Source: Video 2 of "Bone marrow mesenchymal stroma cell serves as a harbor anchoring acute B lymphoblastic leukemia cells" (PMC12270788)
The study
The authors inject L1210 mouse acute lymphoblastic leukaemia cells and bone marrow mesenchymal stroma cells (MSCs) into mice, and use intravital microscopy of the skull (calvarium) and in vivo flow cytometry to study how the two cell types behave in the living animal.

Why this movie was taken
It is one of three movies following individual injected cells in the skull bone marrow of a live mouse. The two cell types were injected separately, 20 min apart. The movie itself has no printed colour key; in the paper's matching figure images, red is L1210 cells labelled with DiD, blue is MSCs labelled with DiI, and green is vessels filled with FITC-dextran. Single panel, all colours overlaid. No clock or scale bar is visible in the frames supplied; the frame interval, time after injection and scale are not stated.

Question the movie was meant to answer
How do individual injected leukaemia cells and MSCs behave, in position and movement relative to each other and to the vessel, over the recording?

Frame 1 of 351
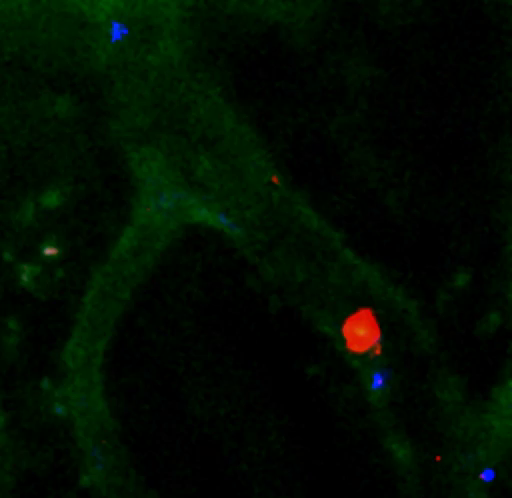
The system is the vascular bed of the skull marrow, where injected cells arrive by blood and either pass through, lodge or adhere. FITC-dextran marks the plasma, outlining a wide vessel that forks around unperfused tissue, either marrow or bone; its calibre and branching suggest a sinusoid or collecting venule. In other work, slow flow and endothelial E-selectin, VCAM-1 and CXCL12 make marrow sinusoids a landing site for leukaemia cells, and MSCs secrete CXCL12 too. The experiment asks whether L1210 cells and MSCs, injected separately, settle near each other, move or stay put.

At the start, one large, rounded DiD-labelled L1210 cell, or possibly a tight cluster, sits within the wider branch near its inner wall without filling the lumen, so plasma could still pass around it. A small DiD-positive protrusion or fragment at its edge points toward a compact DiI-labelled body less than one cell diameter away, close but not clearly touching. Other DiI signals are scattered along the vessels. Whole MSCs are usually larger than L1210 cells, so these small signals may be fragments, or cells only partly in the optical plane. One frame cannot separate adhesion from transit, and the overlay alone does not prove the cell is intravascular.

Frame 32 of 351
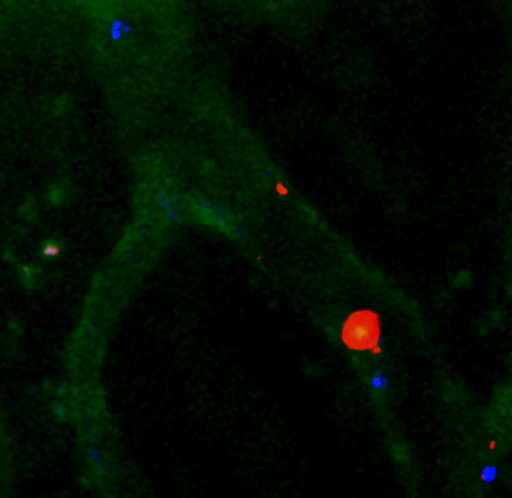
The large L1210 cell is being held in place, which favours lodging or adhesion over free transit. It keeps the same spot near the inner wall while its outline changes only slightly, becoming a little rounder. A freely suspended cell in flowing blood should have been carried off, although flow itself is not visible here and the frame interval is unknown. The small DiD-positive knob stays at the same edge, so it is probably an attached bleb or adherent fragment rather than passing debris. The neighbouring DiI body also stays put and the gap does not close, so the two show proximity without approach.

On the opposite wall, a much smaller DiD-positive body creeps along the vessel toward the L1210 cell's level, by about a third of an L1210 diameter, and looks larger and more elongated. This could be slow crawling or dragging along endothelium, with more of it entering focus. Its size suggests a fragment, or a host cell carrying dye, as readily as a whole L1210 cell.

Smaller DiD-positive material behaves in two ways. One body shows in the narrower branch in a single recorded image (frame 8) and is gone in the next, as expected of something passing. A tiny speck on the inner wall of the wide branch, below the fork, shows faintly and then brightens at one spot, more like a lodged fragment.

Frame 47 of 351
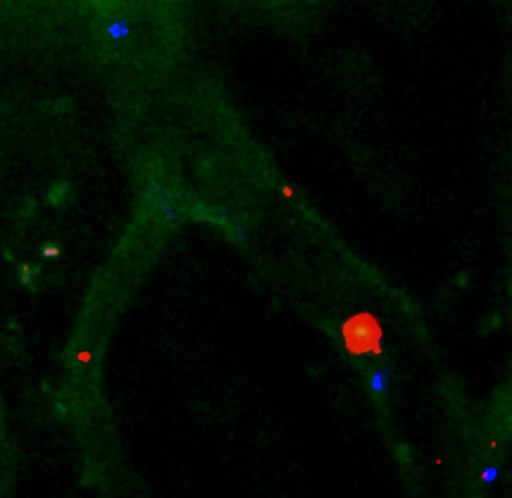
A DiD-positive body newly appears within the narrower branch by the end of this interval, having been absent from that spot just before. Blood flow could have carried it in and left it caught or passing, or it could have moved into focus from another depth; a single sighting cannot tell which. It is only about a third as wide as the arrested L1210 cell, so either it is a fragment or partial optical section, or the large object is more than one cell.

The large L1210 cell stays at its site with its knob attached, its outline only slightly more angular, which strengthens the case for firm retention. Its DiI neighbour also remains, a little elongated, with no clear contact.

The small body on the opposite wall is compact again, so its earlier enlargement was probably reorientation or a focus change. It has nevertheless gained a further tenth or so of an L1210 diameter along the wall in the same direction, which a focus change alone would not explain, so slow creeping along the endothelium remains a good reading.

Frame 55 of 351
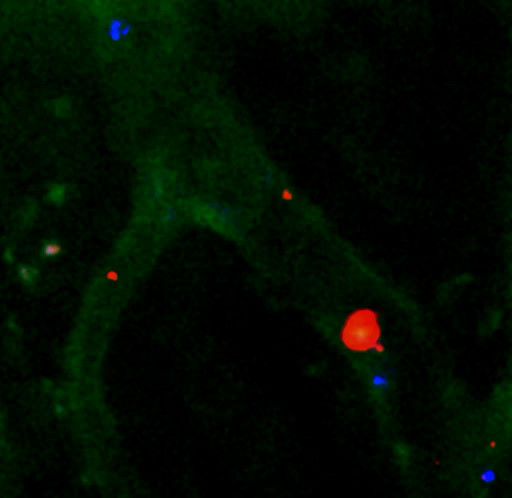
Blood flow is probably carrying small DiD-positive material through the narrower branch while the large L1210 cell stays lodged. The body that appeared in that branch is gone from its spot, and one of similar size now lies about two L1210 diameters nearer the fork. If it is the same body, it was never firmly caught, and the branch probably drains toward the wide trunk. The shift comes as a single step between images, so slow rolling, brief stops and the passage of a second body cannot be told apart.

The L1210 cell keeps its site but its outline has become lobed, and its knob now sits on a narrower neck. This fits a soft cell or cluster deforming while anchored, though rotation or a focal shift could do the same. A trace of DiI signal lies at the neck, too faint to establish contact. The neighbouring DiI body changes orientation without leaving, perhaps pivoting on an attachment, and the gap between them persists.

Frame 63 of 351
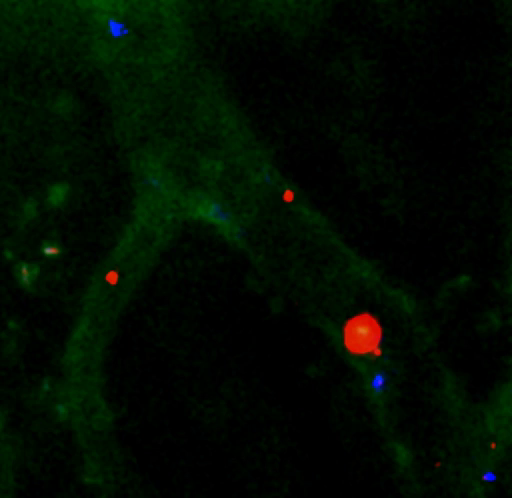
The injected cells and fragments are mostly holding their places in this interval. The small DiD-positive body in the narrower branch has stayed where it last appeared, so it is now lodged or pausing against the vessel wall. That revises my picture of material simply being carried through: if it is the same body as before, it moves in hops between stops, as in intermittent adhesion. The body on the opposite wall of the wide branch has not crawled measurably either.

The large L1210 cell has lost its lobe and is nearly round again, with its knob still attached. Both small DiD-positive bodies became rounder at the same time, so a shared focal or tissue-motion effect probably explains much of the earlier lobing, and my reading of active or flow-driven deformation is weakened.

The DiI neighbour has turned again without leaving, consistent with a tether. A trace of DiD signal now overlaps it, which could be a fragment or spectral overlap. A gap still separates it from the L1210 cell.

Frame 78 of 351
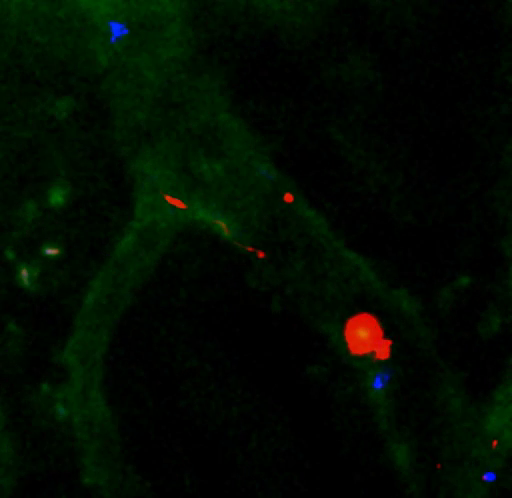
Blood flow or wall adhesion is now probably stretching DiD-positive material along the endothelium at the fork. After little change, in a single step, the body paused in the narrower branch disappears, and an elongated body appears at the fork, with a fine, broken strand ending in a bead along the inner wall of the wide branch. The bead sits where a faint DiD speck was lodged on that wall earlier, so the strand may be anchored there, or new material may have caught on it. Such strands could be membrane tethers pulled from an adherent cell, a deformed fragment, or one moving during the scan. The elongated body may be the missing one carried toward the trunk, but it lies along the wide branch's wall, so fresh material from that branch is equally possible.

The large L1210 cell stays anchored while its knob suddenly enlarges to about half the cell's width, through blebbing, rotation or capture of another fragment. The body on the opposite wall is little changed, so a shared focal shift is a weaker explanation this time. The DiI neighbour stays put, still without clear contact.

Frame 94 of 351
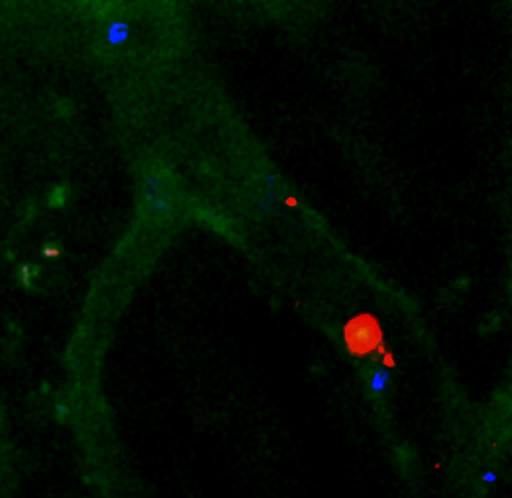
The vessel has cleared the DiD-positive material at the fork, while the large L1210 cell holds its site. The elongated body and beaded strand vanish together, leaving only plasma signal along that wall. Because they appear in just one recorded image, which the movie holds for several frames, material swept by flow or smeared during the scan now seems likelier than a lasting tether. The abrupt steps in my earlier notes partly reflect this sampling, not necessarily sudden biology.

The L1210 cell's knob first shrinks, then resolves into a small bead and a larger outer one, as the main body rounds up. DiD labels membrane, so a bleb pinching off or a tether pearling would look like this, but a bridge may persist out of focus. The shrinkage argues against a stable, fully captured fragment.

The DiI neighbour stays put without clear contact with the main cell body. The small DiD-positive body on the opposite wall creeps on by about an eighth of an L1210 diameter in its earlier direction, so slow movement along the endothelium is continuing. The faint DiI traces at the fork, present on and off since the first image, fade and return in this interval, so they are more likely retained material near the focal limit than passing fragments.

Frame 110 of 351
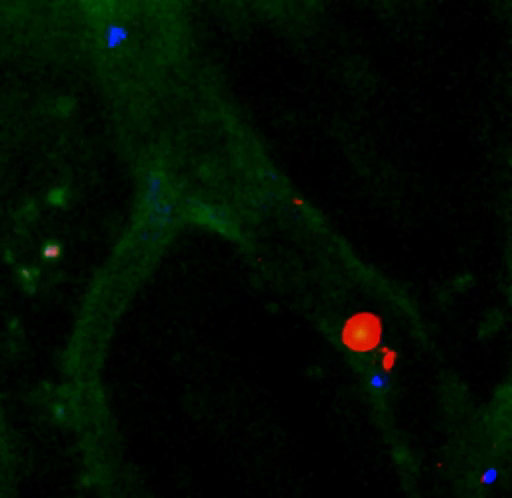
The anchored L1210 cell and its satellite stay together, so the bleb has not been released into the blood. The small linking bead disappears, leaving a clear gap beside one elongated DiD-positive body, then a bead shows at the gap again. The outer body barely moves throughout. A severed fragment in flow should wash away, so a thin tether probably passes in and out of focus, or the satellite has its own hold on the wall. This weakens my pinching-off reading. The main cell becomes almost circular, as expected of a passively held cell rather than one spreading or crawling.

The DiI neighbour keeps its place and looks smaller and rounder, still without clear contact with the main cell. A DiI body farther along the wide branch shows its sliver of DiD more clearly; the sliver has sat on that same edge since the first image, so the two are probably lodged together. The opposite-wall body advances by another sixth or so of an L1210 diameter, mostly before it dims and shrinks. It has now crept roughly three-quarters of an L1210 diameter since the start, too steady and far for focus change alone, though whether it crawls or is dragged is not shown.

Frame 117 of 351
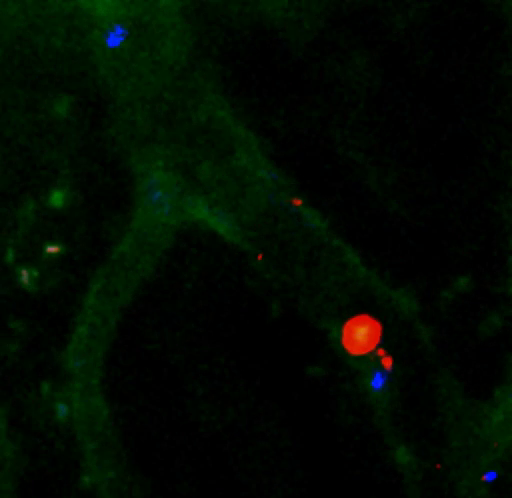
The injected cells stay lodged through this single recorded step, with the changes confined to their small outlying parts. The L1210 cell keeps its site and rounded outline, while its linking bead grows and the outer body becomes smaller and rounder, forming a short chain. This reversal fits membrane beads on a persistent tether, or the chain tilting through focus, better than progressive shedding. The DiI neighbour lengthens toward the outer bead until they nearly abut, so any contact probably involves this satellite rather than the main cell body; overlap in depth remains possible.

The DiD sliver stays beside the DiI body farther along the wide branch, as expected of two bodies lodged together. A DiD speck on the inner wall below the fork brightens without moving, at the place where a speck showed earlier and where the strand's bead ended, so that wall probably still holds a small fragment and had not cleared as fully as I said. The opposite-wall body enlarges a little in place: its advance pauses, and the size change is probably focal.

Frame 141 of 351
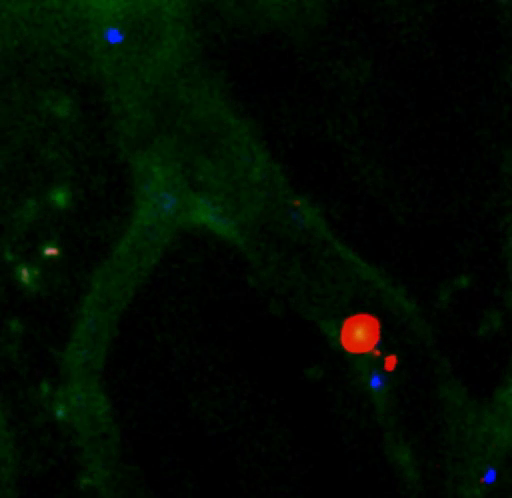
The large L1210 cell remains anchored, and its satellite and DiI neighbour stay beside it without forming a stable junction. The linking bead shrinks while the outer body enlarges and shifts slightly away, and the DiI body becomes compact, so the gap between those two reopens. Their near-contact was therefore brief, perhaps an effect of pivoting or depth, and gives little support for adhesion between the cell types. The chain's continued rearrangement without release still suggests a flexible tether or separate wall attachments.

Smaller DiD-positive material is less persistent in view. The speck on the inner wall below the fork vanishes in one recorded step; since it has already come and gone at that spot, it may have left focus rather than the wall. The opposite-wall body stops advancing and fades in place, briefly appearing as two dim specks, which fits focal loss or a breaking fragment. Farther along the wide branch, the DiD sliver dims but stays by its DiI body as that body turns, supporting shared lodging.

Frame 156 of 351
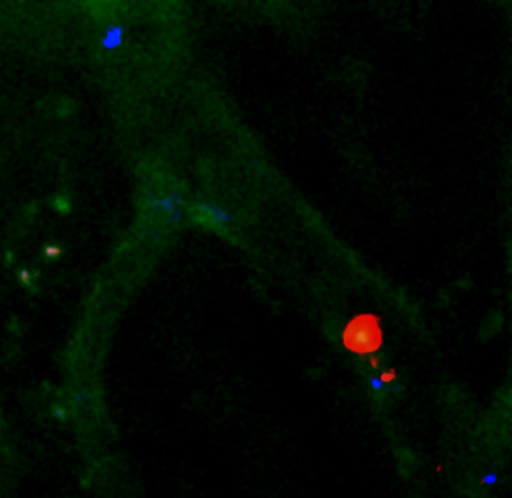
The L1210 cell stays firmly anchored while its chain of satellites stretches away from it, as expected if a flexible membrane tether links them. The main cell first grows ragged bulges at both ends, then rounds up without moving, so this is probably brief blebbing or a motion effect rather than crawling. Its linking bead lengthens and separates from the cell edge, and the outer body shifts by about a third of a cell diameter away from the fork. Flow could be pulling the chain that way, but a change in tilt would look similar.

The outer body now abuts the DiI neighbour, which has hardly moved. This second near-contact makes repeated touching with the satellite more plausible than I allowed, though depth overlap remains possible and the main cell is still separate.

On the opposite wall, the DiD speck and the faint DiI trace beside it vanish together, through release or focal loss. DiI traces at the fork persist and strengthen, as expected of material held there rather than passing.

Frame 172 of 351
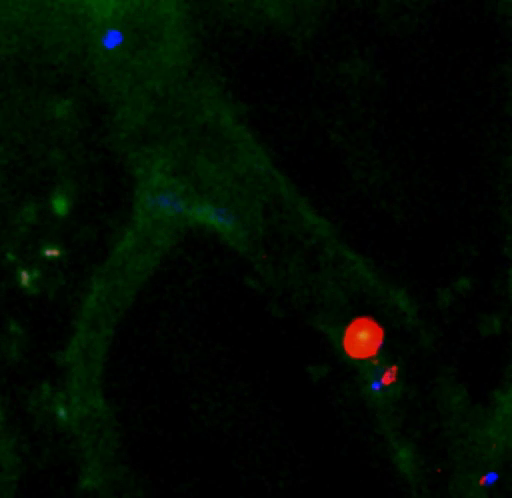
The L1210 cell remains lodged while its satellite loosens into a mottled, elongated cluster, as if it were a clump of membrane fragments rather than one smooth bleb. The linking bead shrinks steadily almost to nothing as the outer body enlarges without drifting away. Either the tether is thinning or leaving focus, or the satellite holds the wall or its neighbour independently. The main cell turns ragged at both ends again, then rounds up in place; this quick recurrence at the same ends favours small movements during scanning over true blebbing.

The DiI neighbour briefly swells with a DiD speck at its edge, then becomes compact again, still beside the satellite. Faint DiI signal now lies between them and the main cell, with a trace on that cell's edge. This could be shared debris or spectral overlap, so contact remains unproven.

Farther along the wide branch, the dimmed DiD sliver strengthens again against its DiI body, supporting shared lodging there.

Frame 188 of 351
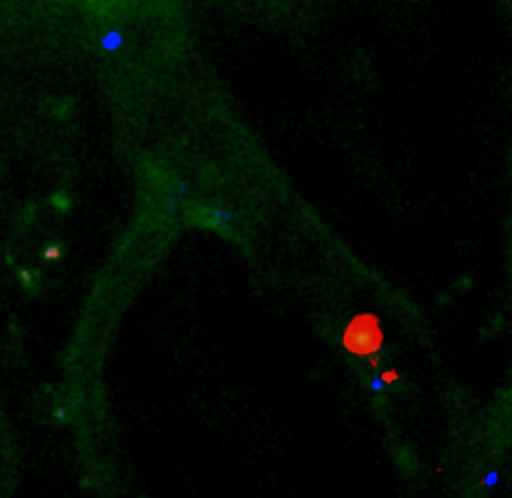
The L1210 cell stays anchored and its satellite tightens again rather than breaking up. The mottled cluster first condenses into a compact DiD-positive body with a separate speck, then appears as one angular body in the same place, while the linking bead, almost lost before, regrows at the main cell's edge. This reversal weakens my idea of a thinning tether or a loosening clump; a flexible chain turning through the focal plane is likelier. The main cell keeps a notched shoulder on its fork-facing side in both newly recorded images, so this could be a slight real deformation, but it has not crawled.

The DiI neighbour remains almost touching the satellite, still separate from the main cell body. The faint DiI between them fades, though a trace stays on the L1210 cell's edge.

Farther along the wide branch, the DiD sliver dims again but keeps to the same edge of its unmoved DiI body, so shared lodging still fits, with the dimming probably focal. The fork's DiI patches become broken and streaky, probably weak signal or motion during scanning.

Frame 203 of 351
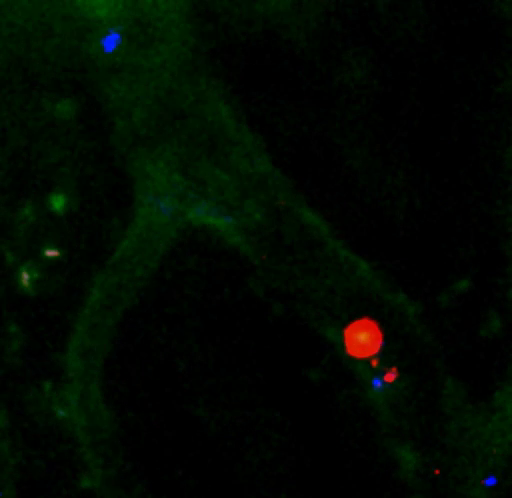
The L1210 cell stays lodged and regains a nearly circular outline, losing its notched shoulder in one recorded step. A spreading or crawling cell would more likely build on such a deformation, so the notch was probably brief passive distortion or scan motion.

Its satellite resolves into a compact DiD-positive body with a smaller one beside it, which then appear partly rejoined without drifting off. That fits a clump of linked membrane beads changing tilt better than the single angular body I described. The linking bead also persists, keeping a flexible chain plausible.

DiI signal now tints the satellite, while the DiI neighbour stays beside it. Closely lodged fragments could produce this, as could lipophilic dye transfer, which DiI is known to undergo in other xenograft work (PMC10353338), or spectral overlap, so it does not establish MSC–leukaemia adhesion. The main cell body remains separate from that neighbour.

Farther along the wide branch, a DiD speck strengthens almost in place, suggesting a retained fragment. The nearby DiI body flattens without leaving, and its DiD sliver dims further but is still on the same edge, so the pair has not come apart.

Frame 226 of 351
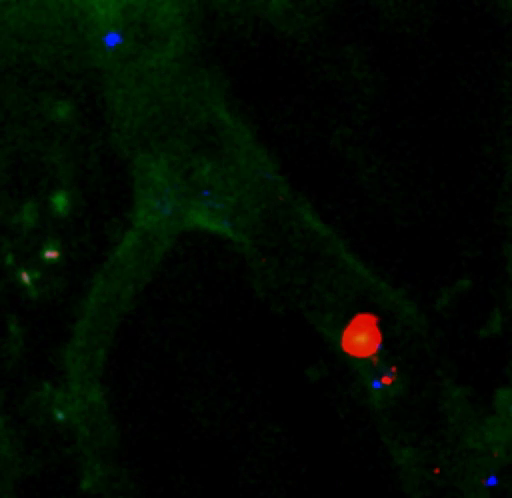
The L1210 cell remains lodged, holding its site and near-circular outline for most of the interval before a broad bulge with a notch appears on its fork-facing side in the last recorded image. Its base does not advance, so this is not crawling. A shoulder formed and vanished on this side before, so repeated blebbing, or part of an overlapping second cell tilting into view, deserves more weight than I gave it; scan motion is still possible.

The satellite contracts into one elongated DiD-positive body, then resolves again into a larger and a smaller bead with faint DiI between them. The linking bead dims early and stays faint without the satellite drifting off, so the satellite probably has its own hold on the wall or on the adjacent DiI body. That neighbour stays nearly touching it, still separate from the main cell.

The DiI trace on the L1210 cell's edge persists, favouring an attached fragment over random noise, though spectral overlap remains possible. At the fork, a compact DiI speck appears within the lumen and brightens over two recorded images at nearly one place, as a newly caught fragment or one entering focus would. Farther along, the DiD speck stays put, strengthening the case for retention.

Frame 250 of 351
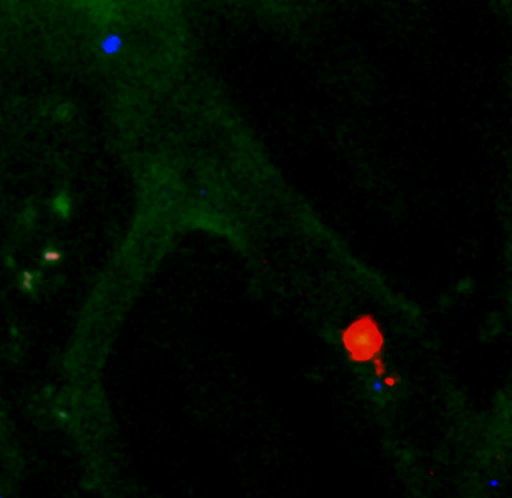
The L1210 cell stays anchored, and its connection to the satellite becomes visible again as a nearly continuous DiD-positive chain. The fork-facing bulge disappears in one recorded step, so an overlapping second cell now seems less likely than I suggested; brief blebbing or scan motion remains possible. The cell is then nearly round before turning angular, without advancing.

The satellite's two beads first persist, then draw together as one irregular body. In the last recorded step, it becomes compact while the linking bead lengthens into a short string reaching toward it. This favours a persistent flexible membrane tether turning through focus over my suggestion of an entirely separate hold, though the satellite could have both attachments.

The DiI neighbour dims and shrinks in place, still beside the satellite but not the main cell. The compact DiI speck at the fork first brightens, then fades at the same spot. The other fork DiI and the farther DiI body and DiD speck also weaken, while the trunk's DiI body stays strong, so uneven focal drift is likelier than coordinated release. The DiI trace on the L1210 edge is largely lost, weakening the attached-fragment interpretation.

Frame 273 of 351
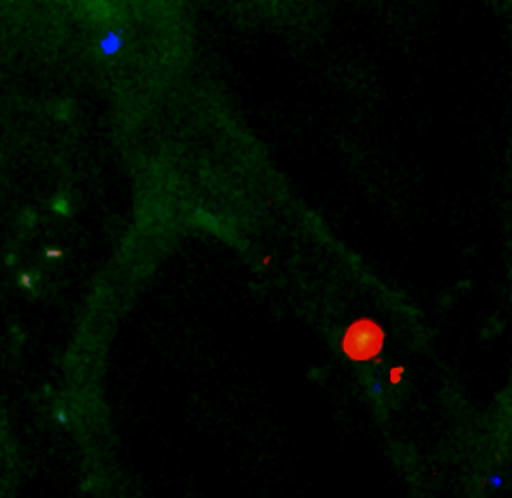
The L1210 cell stays anchored while its satellite swings away from the DiI neighbour, so those two are probably not firmly joined. The satellite shifts across the vessel by about a quarter of an L1210 diameter, mostly in one recorded step, and ends larger and two-lobed, while the dimming DiI body stays in place. This weakens my suggestion that the satellite also holds onto that neighbour. The linking string retracts to one bead, then to a trace at the cell's edge, yet the satellite is not swept off; a membrane tether too thin or out of focus could hold it, as could its own wall attachment. The main cell rounds up without advancing, as expected of passive retention.

On the inner wall below the fork, a DiD speck disappears, returns faintly and then strengthens at nearly the same spot. A lodged fragment crossing the focal plane fits better than repeated arrivals.

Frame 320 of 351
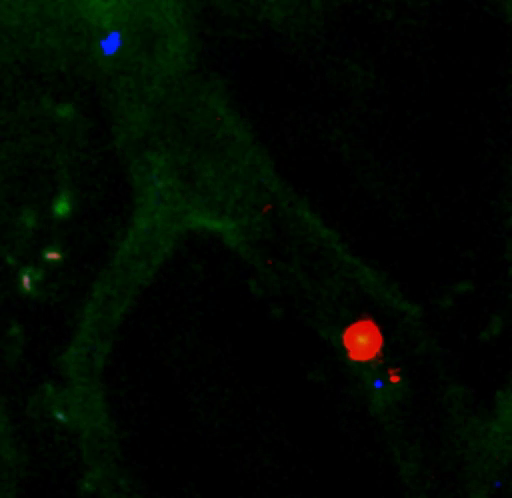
The vessel keeps holding the same injected material: the large L1210 cell stays anchored, turning only slightly angular, with no advance toward the DiI-labelled neighbour. That neighbour regains its signal in one recorded step, so its earlier dimming was probably focal drift rather than loss. The satellite contracts, becomes lobed again, then resolves into two DiD-positive pieces that stay side by side. This fits linked membrane beads tilting through focus, although real separation without release is possible. It lies slightly nearer the DiI body but still apart, so stable adhesion remains unsupported. The linking bead strengthens briefly, then fades to a trace.

Below the fork, the inner-wall DiD speck fades and then brightens in place, supporting retention. A second speck nearer mid-vessel, barely detectable at first, holds its place and emerges as strongly as the first; both are brightest in the same recorded image, as expected if lodged fragments share a focal shift. Fragments truly free in mid-stream should wash away, so this one probably adheres to the vessel's roof or floor.

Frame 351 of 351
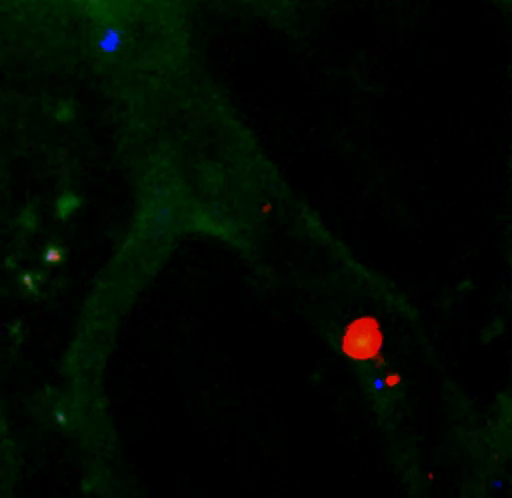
The L1210 cell ends the recording where it began, lodged in the wide branch and slightly angular at the last step, so the movie supports retention rather than crawling or visible extravasation. Its satellite's two pieces merge into one compact body, which becomes angular, enlarges toward the DiI neighbour, then contracts beside it. The linking bead returns faintly, so a flexible chain of membrane beads still fits best. The satellite and neighbour end almost touching, but no lasting junction is shown, and the L1210 cell body remains separate from the neighbour.

Below the fork, the inner-wall DiD speck brightens, then is lost, while the mid-vessel speck persists. My shared-focus explanation is therefore incomplete: they may lie at different depths. The wall speck has faded and come back at one spot so often that loss of focus is likelier than release. A DiD speck farther along the wide branch also appears at the end, possibly the earlier retained fragment returning to focus.

Bodies outside the narrower branch carry mixed DiD, DiI and FITC-channel signal and move only with the tissue, so they are probably dye-laden host phagocytes or autofluorescent.

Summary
Blood delivers injected cells to skull-marrow vessels, where wall adhesion or narrow calibre can hold them. Here a large DiD-labelled L1210 cell, possibly a tight cluster, stays in the wide branch from frame 1 to 351, moving little more than the surrounding tissue. It spans only about half the visible lumen, so adhesion is likelier than plugging, although adhesion molecules and flow were not imaged. Its outline changes briefly without crawling.

By frame 78 its small DiD-positive knob has enlarged, and by 94–102 it is a separate satellite with a linking bead that comes and goes. Between 141 and 156 the satellite moves about a third of an L1210 diameter farther from the fork, then keeps a similar distance from the cell. Linked membrane beads are the likeliest explanation; separate attachment remains possible.

Smaller DiD-positive material behaves in three ways. Some turns over fast: bodies show in the narrower branch at frame 8 and at 47–77, and a strand at the fork at 78 is gone by 94. One body creeps along the opposite wall of the wide branch, about three-quarters of an L1210 diameter between frames 1 and 110, toward the L1210 cell's level, then stalls, fades and is gone by 156. Specks on the walls fade and return at the same places for most of the movie, as lodged fragments would. DiI bodies mostly hold their places. The 351 frames hold only about 46 recorded images, each repeated, and the interval is unknown.

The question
The movie answers this partly. The large L1210 cell stays lodged beside the inner wall without visible crawling or extravasation (frames 1, 141 and 351). The nearest DiI body, taken as an MSC or its fragment, also stays; the two centres end only about a tenth of an L1210 diameter closer, within the scatter from changing outlines, and the two main bodies never clearly meet. What approaches is the satellite: its gap to the DiI body closes to almost nothing by 149–188, reopens to about a third of an L1210 diameter at 258–281, and nearly closes again at 343–351, so stable adhesion is not shown. Farther along the branch, a DiI body carries DiD on the same edge from frame 1 until it dims near 250, probably a fragment lodged with it. In a companion movie of the study, a DiI-labelled cell travels along a vessel past two fixed ones in successive steps, so such travel can be recorded and is not seen in the main bodies here. With one large L1210 object, small DiI bodies, no depth information and no clock, the movie cannot establish attraction, independence, speed or typical behaviour.

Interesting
1. The L1210 cell's satellite separates without washing away. It could be held by a membrane tether, which in neutrophils is thinner than light microscopy resolves (PMC8230032), or be a separately lodged fragment. I am moderately confident of a link, because the linking bead keeps returning. Fast z-stacks with a second membrane label and a viability dye would test this.

2. DiD-positive material along the fork's inner wall forms a beaded strand in one recorded image (frame 78), its end bead at the spot where a DiD speck is seen before and after. Flow may stretch material caught on that fragment, or scanning may smear a moving body. Confidence is low. Faster line scans with flow tracking, with and without selectin or VCAM-1 blockade, would separate these.

3. Two small bodies move slowly while the large cell does not: the DiD-positive one on the opposite wall, and the DiI body in the trunk, which shifts by about a quarter of an L1210 diameter relative to the tissue between frames 1 and 351. Crawling along endothelium or dragging by flow could do this; the DiD-positive one moves away from the trunk, which would be against the flow if the wide branch drains that way, but flow direction is not shown. Confidence that the DiD-positive one truly moves is high, and for the DiI body low to moderate. Drift-corrected 3D tracking with flow mapping would test the cause; genetic reporters would exclude host cells carrying dye.

